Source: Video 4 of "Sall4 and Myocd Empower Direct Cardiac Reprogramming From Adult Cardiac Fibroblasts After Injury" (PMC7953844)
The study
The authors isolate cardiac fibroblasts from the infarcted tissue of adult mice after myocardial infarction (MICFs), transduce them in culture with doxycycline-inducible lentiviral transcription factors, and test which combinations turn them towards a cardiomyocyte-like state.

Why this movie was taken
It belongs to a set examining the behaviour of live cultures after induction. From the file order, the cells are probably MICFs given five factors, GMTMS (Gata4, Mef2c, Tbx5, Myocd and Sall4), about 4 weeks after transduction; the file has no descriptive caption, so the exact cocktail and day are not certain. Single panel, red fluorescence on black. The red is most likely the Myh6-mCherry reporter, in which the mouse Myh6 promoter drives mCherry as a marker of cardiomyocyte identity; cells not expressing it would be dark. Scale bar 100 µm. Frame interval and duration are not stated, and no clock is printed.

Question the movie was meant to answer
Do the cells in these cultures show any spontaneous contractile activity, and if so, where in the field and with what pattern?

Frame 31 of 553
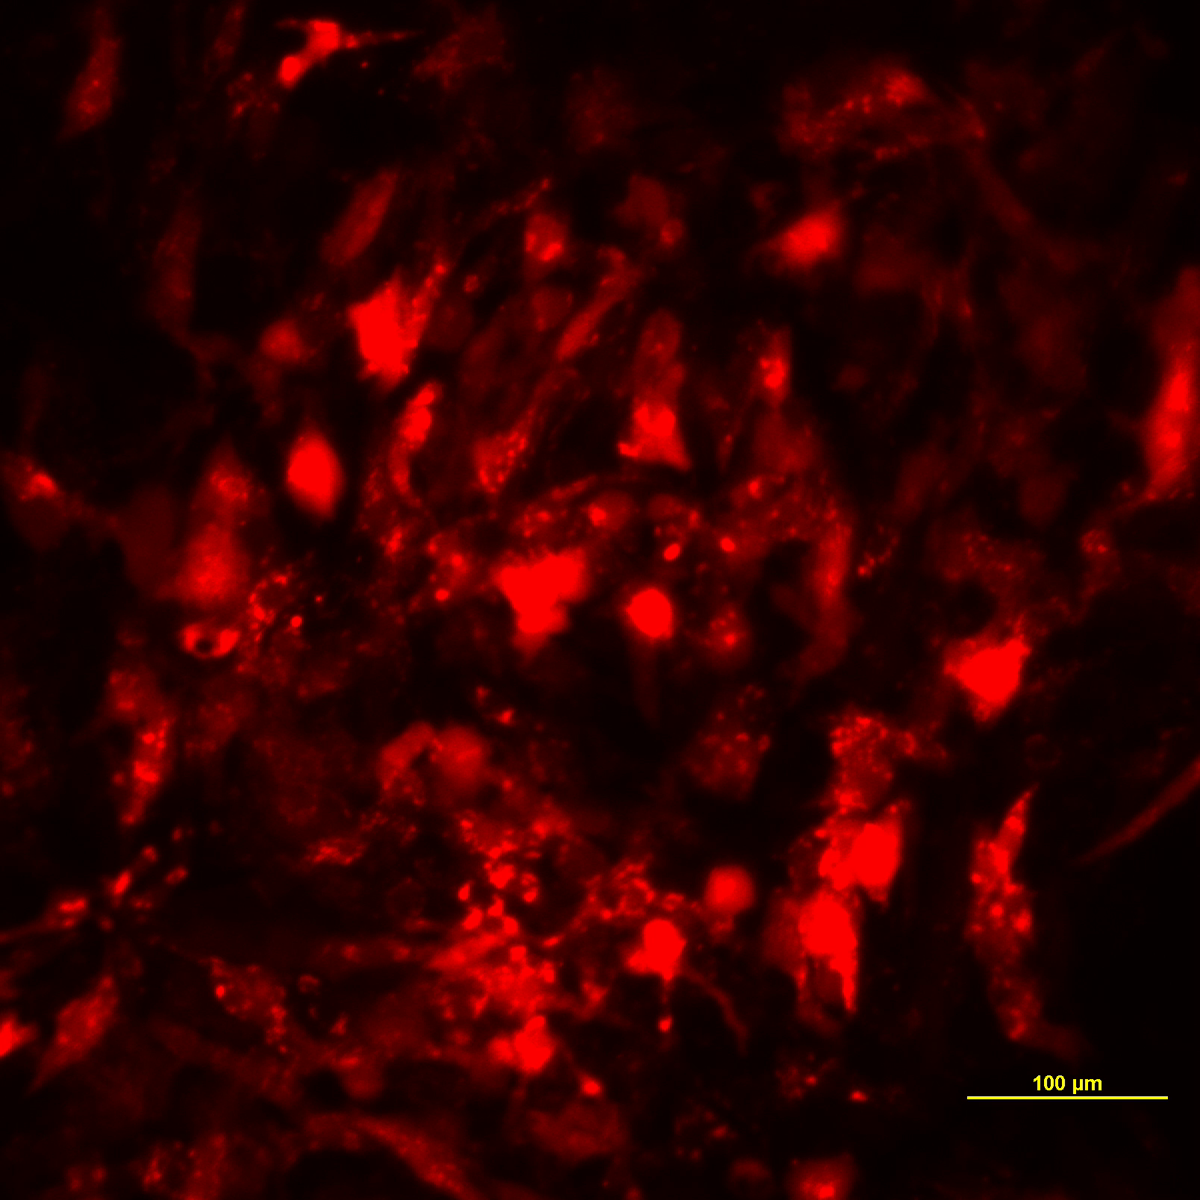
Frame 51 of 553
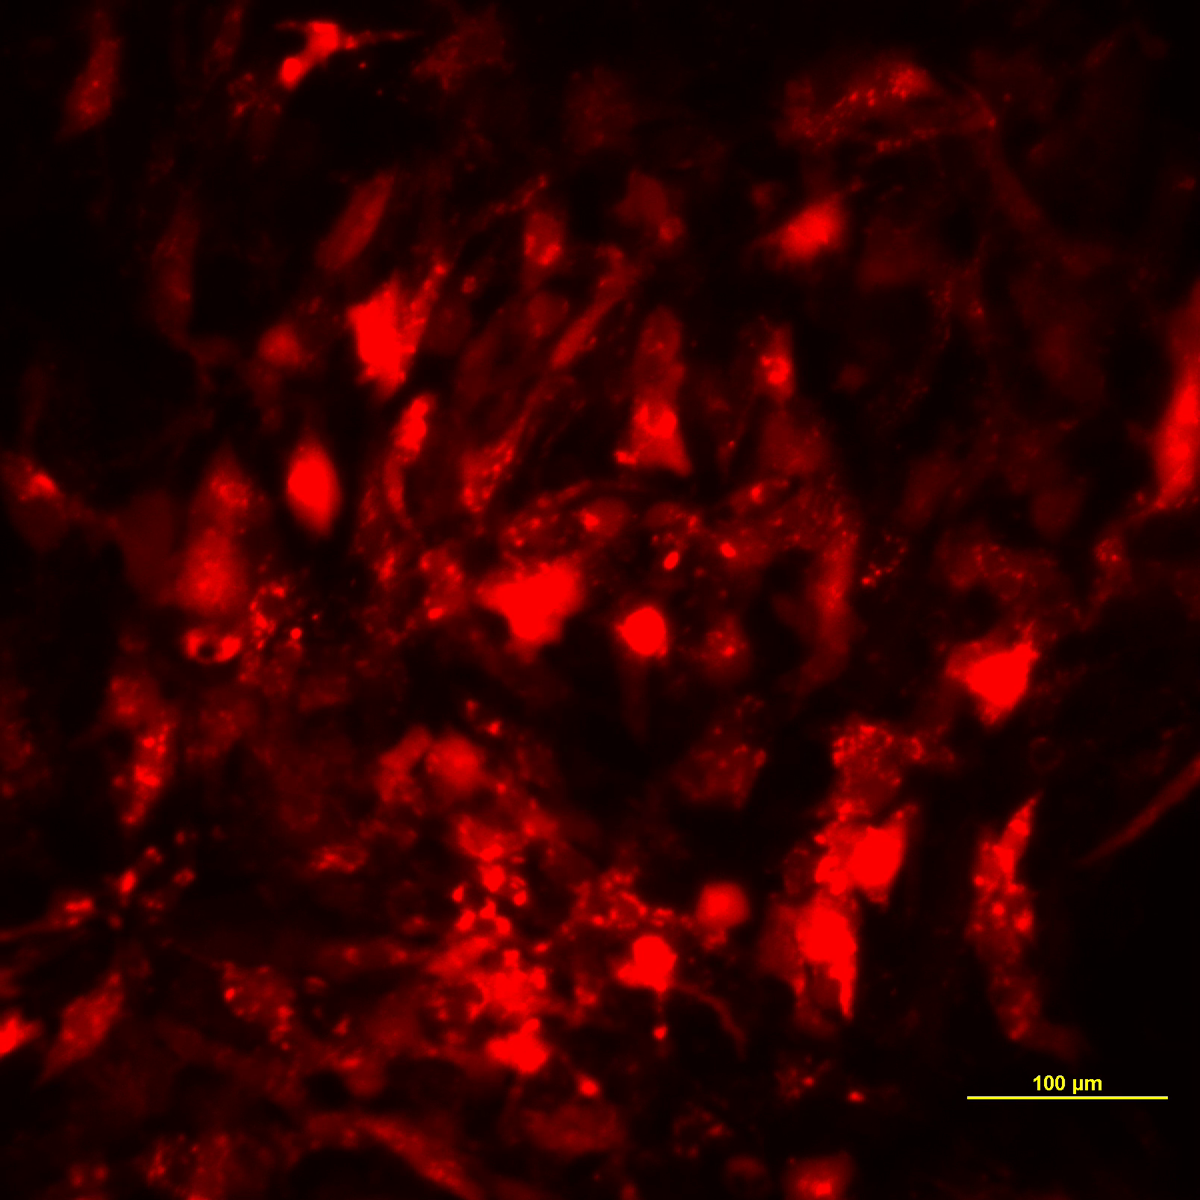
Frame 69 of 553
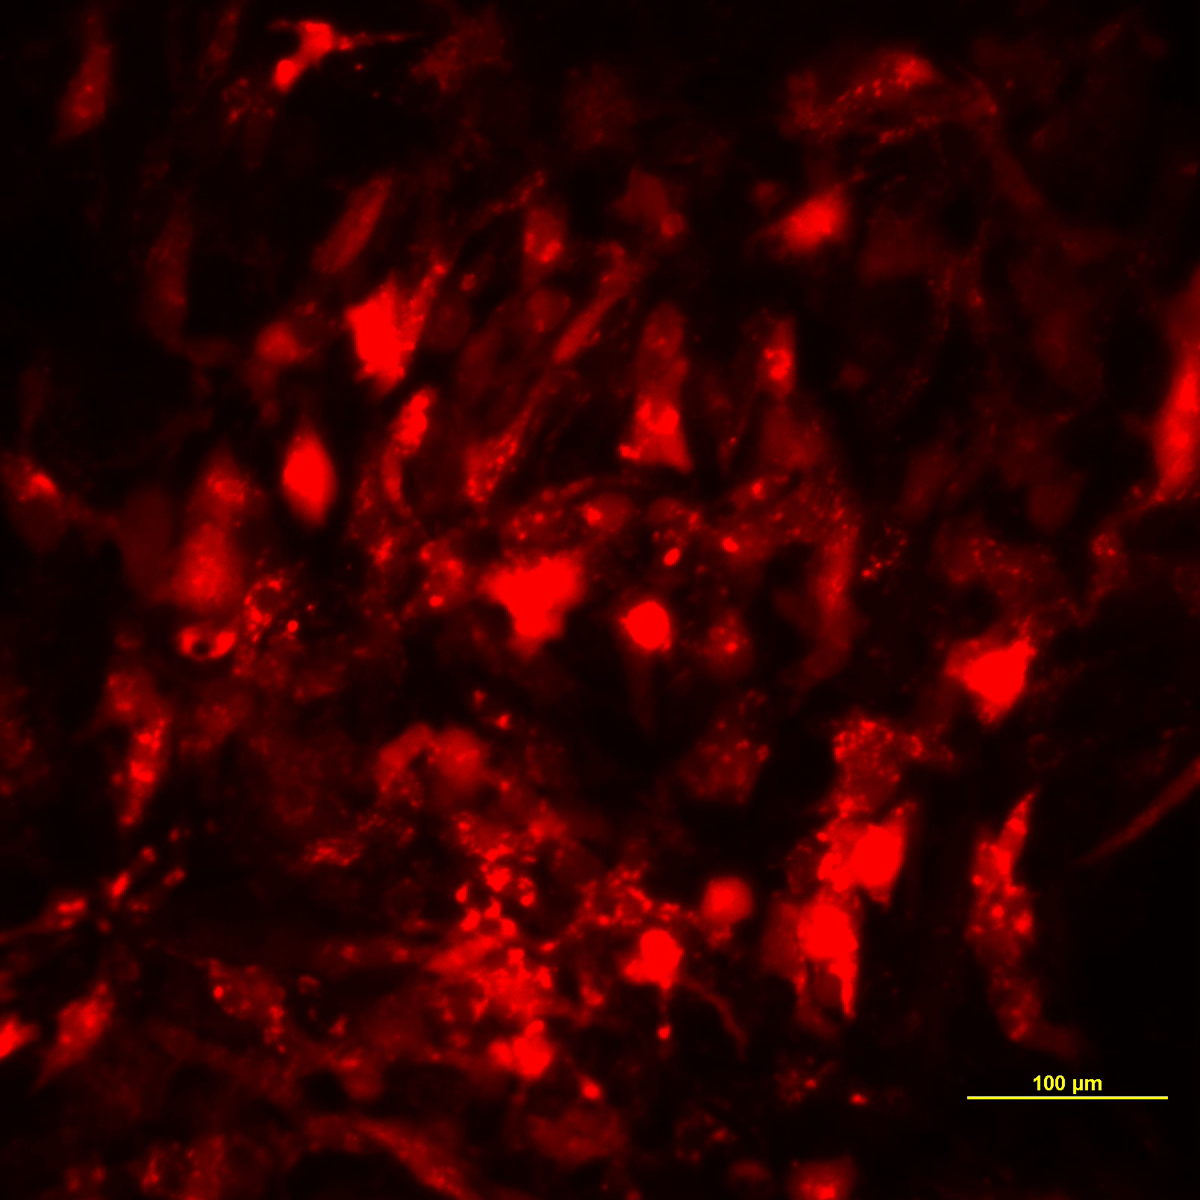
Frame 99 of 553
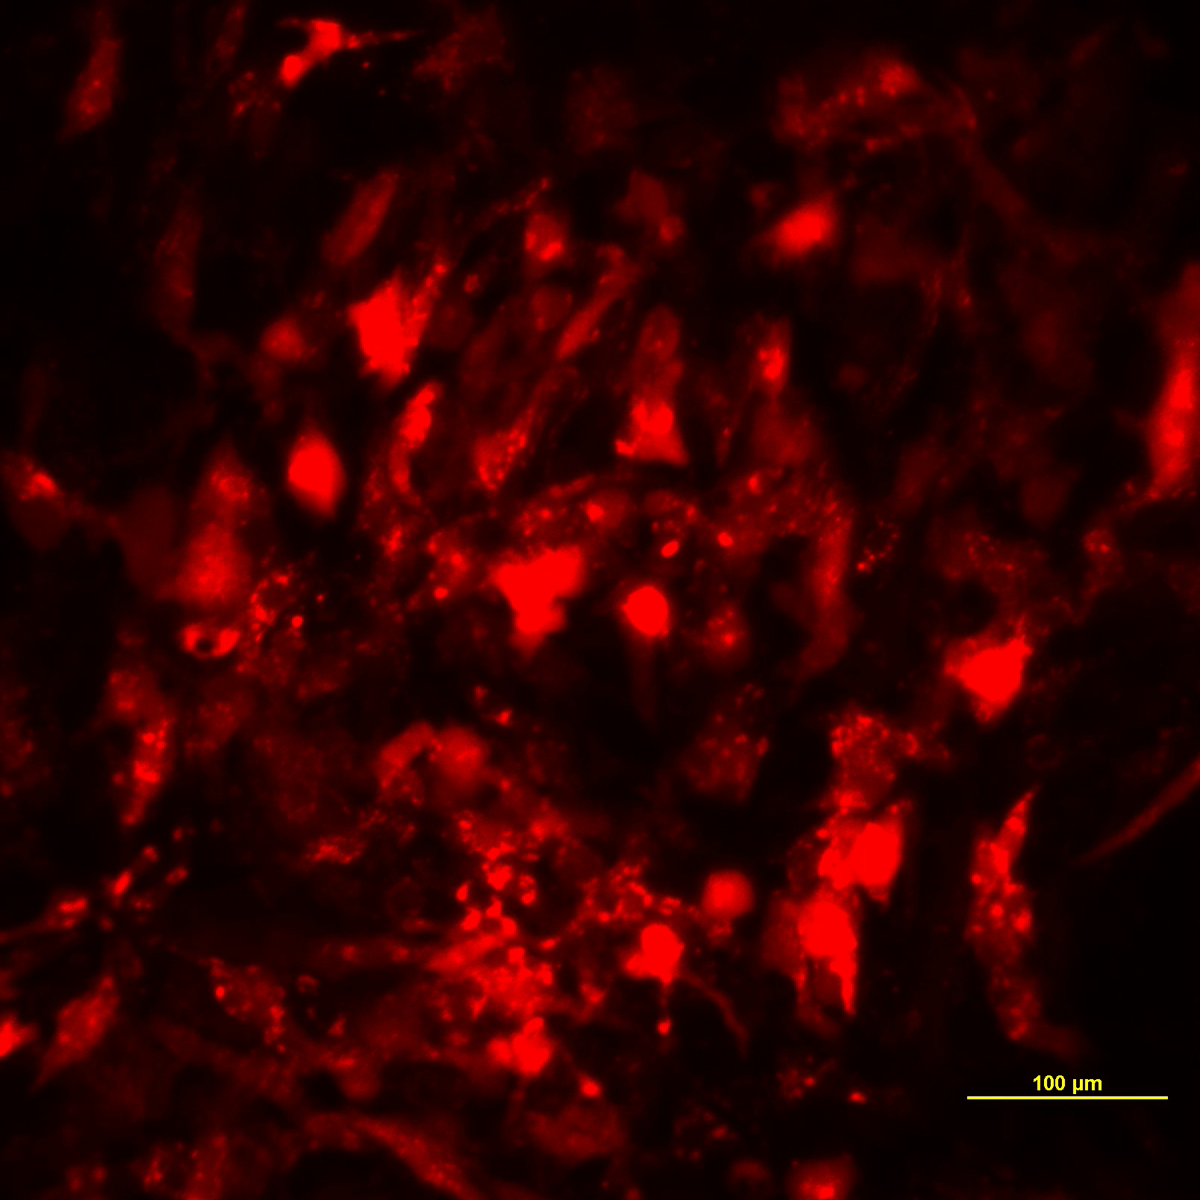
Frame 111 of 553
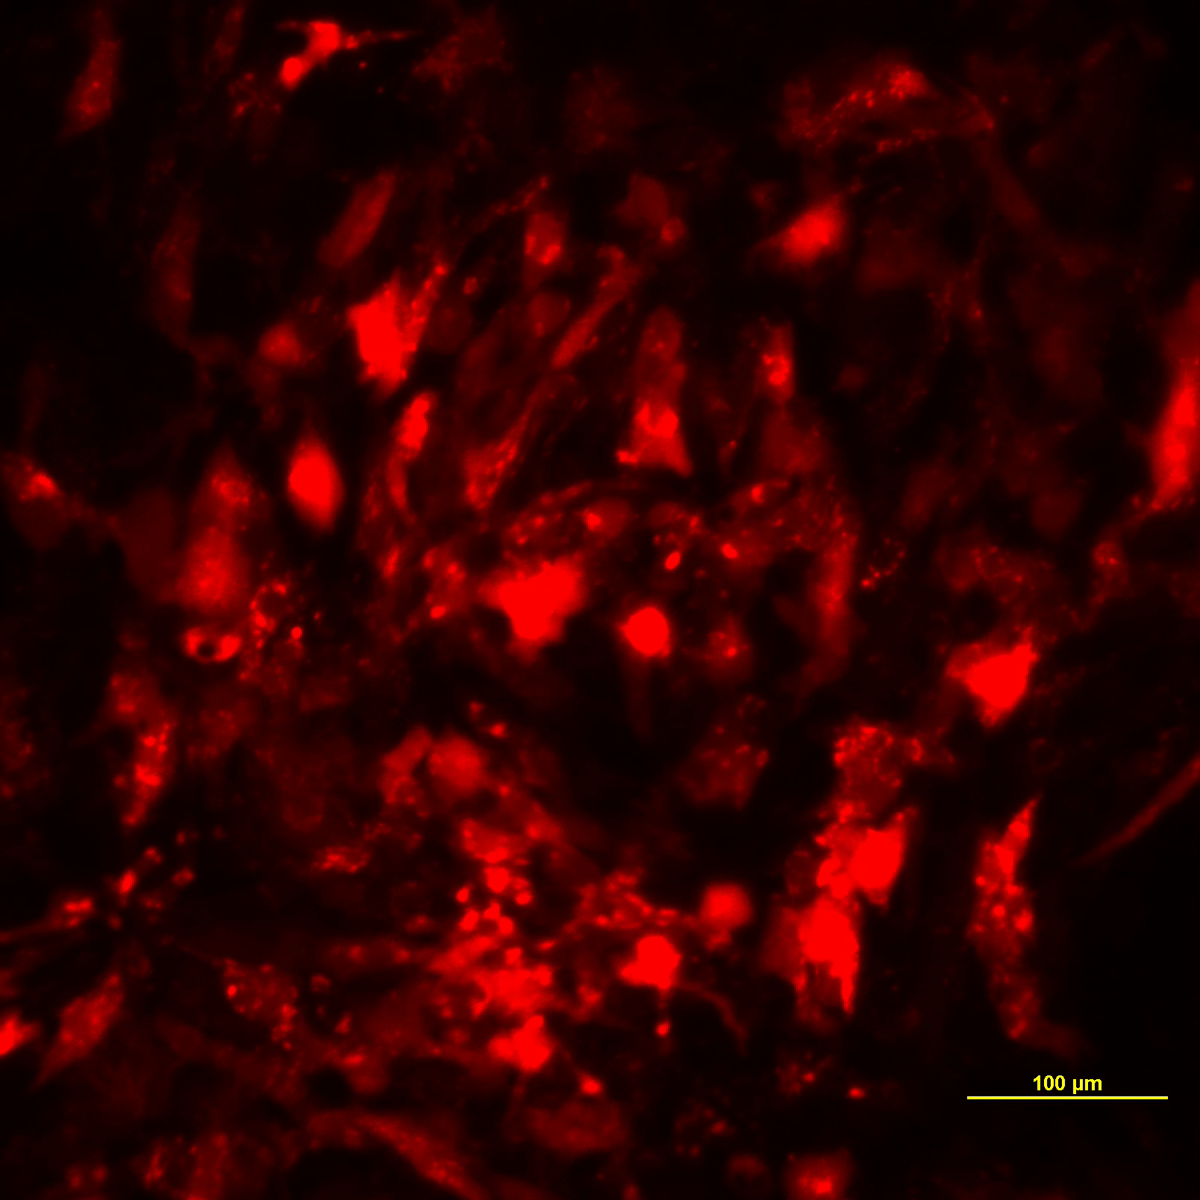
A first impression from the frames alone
Shortening circulates clockwise in every beat, sometimes with no pause before it restarts. Seen: in all eight beats local shortening visits the same regions in the same circular order. The passage takes roughly 45-55 frames of a mean cycle of about 68. Twice the upper left shortens one image after the last trace fades below the large bright cell (frames 333-343 and 398-407). At other times there are several images of rest (about 121-167 and 471-490). Known: slow conduction in cardiac cell layers permits re-entry around an obstacle. Inference: a wave may circle a poorly excitable core, with the unseen part of the loop in non-contracting or out-of-view cells. The variable pause fits a restarting source at the upper-left margin at least as well. A persistent ordered sequence in a reprogrammed fibroblast layer would be notable, because the background mentions no spatial pattern.

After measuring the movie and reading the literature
Heart-like cell layer detours waves after short pauses
In one field of fibroblasts reprogrammed towards heart muscle, beats start in one corner and, after short rests, travel clockwise the long way round (7 of 7 beats), while after longer rests in a second movie of the same field they reach the far side almost at once (4 of 4), which suggests a rate-dependent block rather than a wave circling endlessly.

What cannot be tested comes first: there is no voltage or calcium map of this field, no pacing, no second field and no frame interval. The order of contraction is seen; its cause is inferred.

The red movie does show an ordered wave. It holds about 60 distinct images, one per ~9.25 video frames. Local shortening begins at upper left in 8 of 8 beats, then passes the upper middle, right and lower right, then lower left, and ends left of centre, beside its start. This clockwise order holds in 7 of 8 beats; beat 3 is a shortened version with lower left as early as lower right. The mean cycle is ~68 frames and the pause before restart ranges from 1.6 to 5.4 images, as the reader reported.

Video_3 appears to be the same field in phase contrast: motion maps correlate at 0.75 with best alignment at zero shift. There the loop is not obligatory. Of 9 beats, 5 spread almost directly from upper left, 3 took the clockwise detour and 1 failed to spread. Over both movies, 7 of 7 beats after intervals of 5.7-6.7 images reached left-centre late (3.7-5.6 images); in Video_3, 4 of 4 after 7.1-8.9 images reached it early (0-1.3). In Video_3 alone, rho is -0.82, exact p 0.034, n 7. Order through the lower left relative to lower right changes between modes, which excludes a fixed camera delay.

Evidence against is real. In Video_4 alone the trend is not significant (p 0.22, or 0.33 without an ambiguous beat), and 0 of 2 beats after its longest intervals were as direct as those in Video_3. The interval split was made after seeing the data. In 3 of 5 near-direct beats the two areas contracted too close together to show travel, so a second pacemaker at left-centre is a serious rival (25%).

I favour a focal upper-left driver plus a boundary that blocks after short rests (55%). In one beat upper left fired about half an image before left-centre, so the returning wave did not trigger that beat; this is a single event near the time resolution. Continuous re-entry as the driver is unlikely (10%); a closed loop on one or two short-gap beats is not excluded.

The paper reports beating only; Figures 2, 3, 7 and supplement pages 3, 4, 5, 7 show no propagation. The nearest opened paper, PMC6004038, shows micro-re-entry around lines of block in HL1-6 layers. What remains new is an interval-dependent route in one field of directly reprogrammed cells.

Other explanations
1. Two pacemakers, UL and left-centre, that fuse after long pauses (25%). For: UL and LC coincide within one image in 3 of the 5 near-direct beats of Video_3 (1-3), giving no measurable travel. Against: UL led LC by 1.0 and 1.3 images in the other 2 (4, 8). Not excluded at this sampling.
2. Sustained re-entry around the core as the driver (10%); a closed loop on one or two short-gap beats (20%, overlapping with the other readings). For: the path nearly closes and some gaps are only 1.1-1.8 images; Video_4 gap variability does not argue against it. Against: order changes in the same field; UL preceded LC in 1 beat; quiet periods of several images even with unlabelled cells visible. A path out of view is untested.
3. Passive stretch and recoil (5%). Neighbouring areas do stretch as the front approaches, but regions shorten below rest, in two different orders.
4. Camera readout, drift or compression (under 2%). A readout delay has a fixed direction; the order here changes.

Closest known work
Nearest opened: PMC6004038 (passages). HL1-6 cardiac-line monolayers show spontaneous micro-re-entry around thin lines of functional block, need triggers, conduct at ~41 mm/s and hold a fixed core for 10 s. Same: triggers, a thin blocking line, rotation at microscopic scale. Different: optical mapping of a cell line with sustained circuits; here contraction only, directly reprogrammed adult fibroblasts, and a route that changes with the preceding interval. What is left as new: this behaviour in a directly reprogrammed layer, in one field.

Seen only as search openings, not opened: PMC5681702 (model, re-entry at fibroblast clumps depends on pacing frequency); PMC4533242 (model, premature beats form a unidirectional block line in infarct border zone); PMC4452796 and PMC5644204 (focal and re-entrant activity in rat monolayers or co-cultures); PMC3123623 (fibroblast links slow propagation). Six searches of titles and abstracts in open papers found no report in directly reprogrammed cardiomyocytes.

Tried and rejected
Lucas-Kanade flow failed on one image, replaced by TV-L1. Template matching of Video_3 inside Video_5 gave no credible match (best 0.064), so Video_5 is not a wider view of this field. Video_5 frame differences and flow: no visible rotation; some images repeated. Upper right corner of Video_3: flow unreliable (striped), so upper-right timings there are weak. Interval dependence in Video_4 alone: not significant with or without beat 2. Greater variability of the gap than of the interval as proof of a focal driver: held in Video_3 only, not used as proof. Pooled rho -0.68 (n 14) treats two movies of one field as one sample and is not relied on. Absolute speed and rate: not claimed, as the frame interval is unknown.

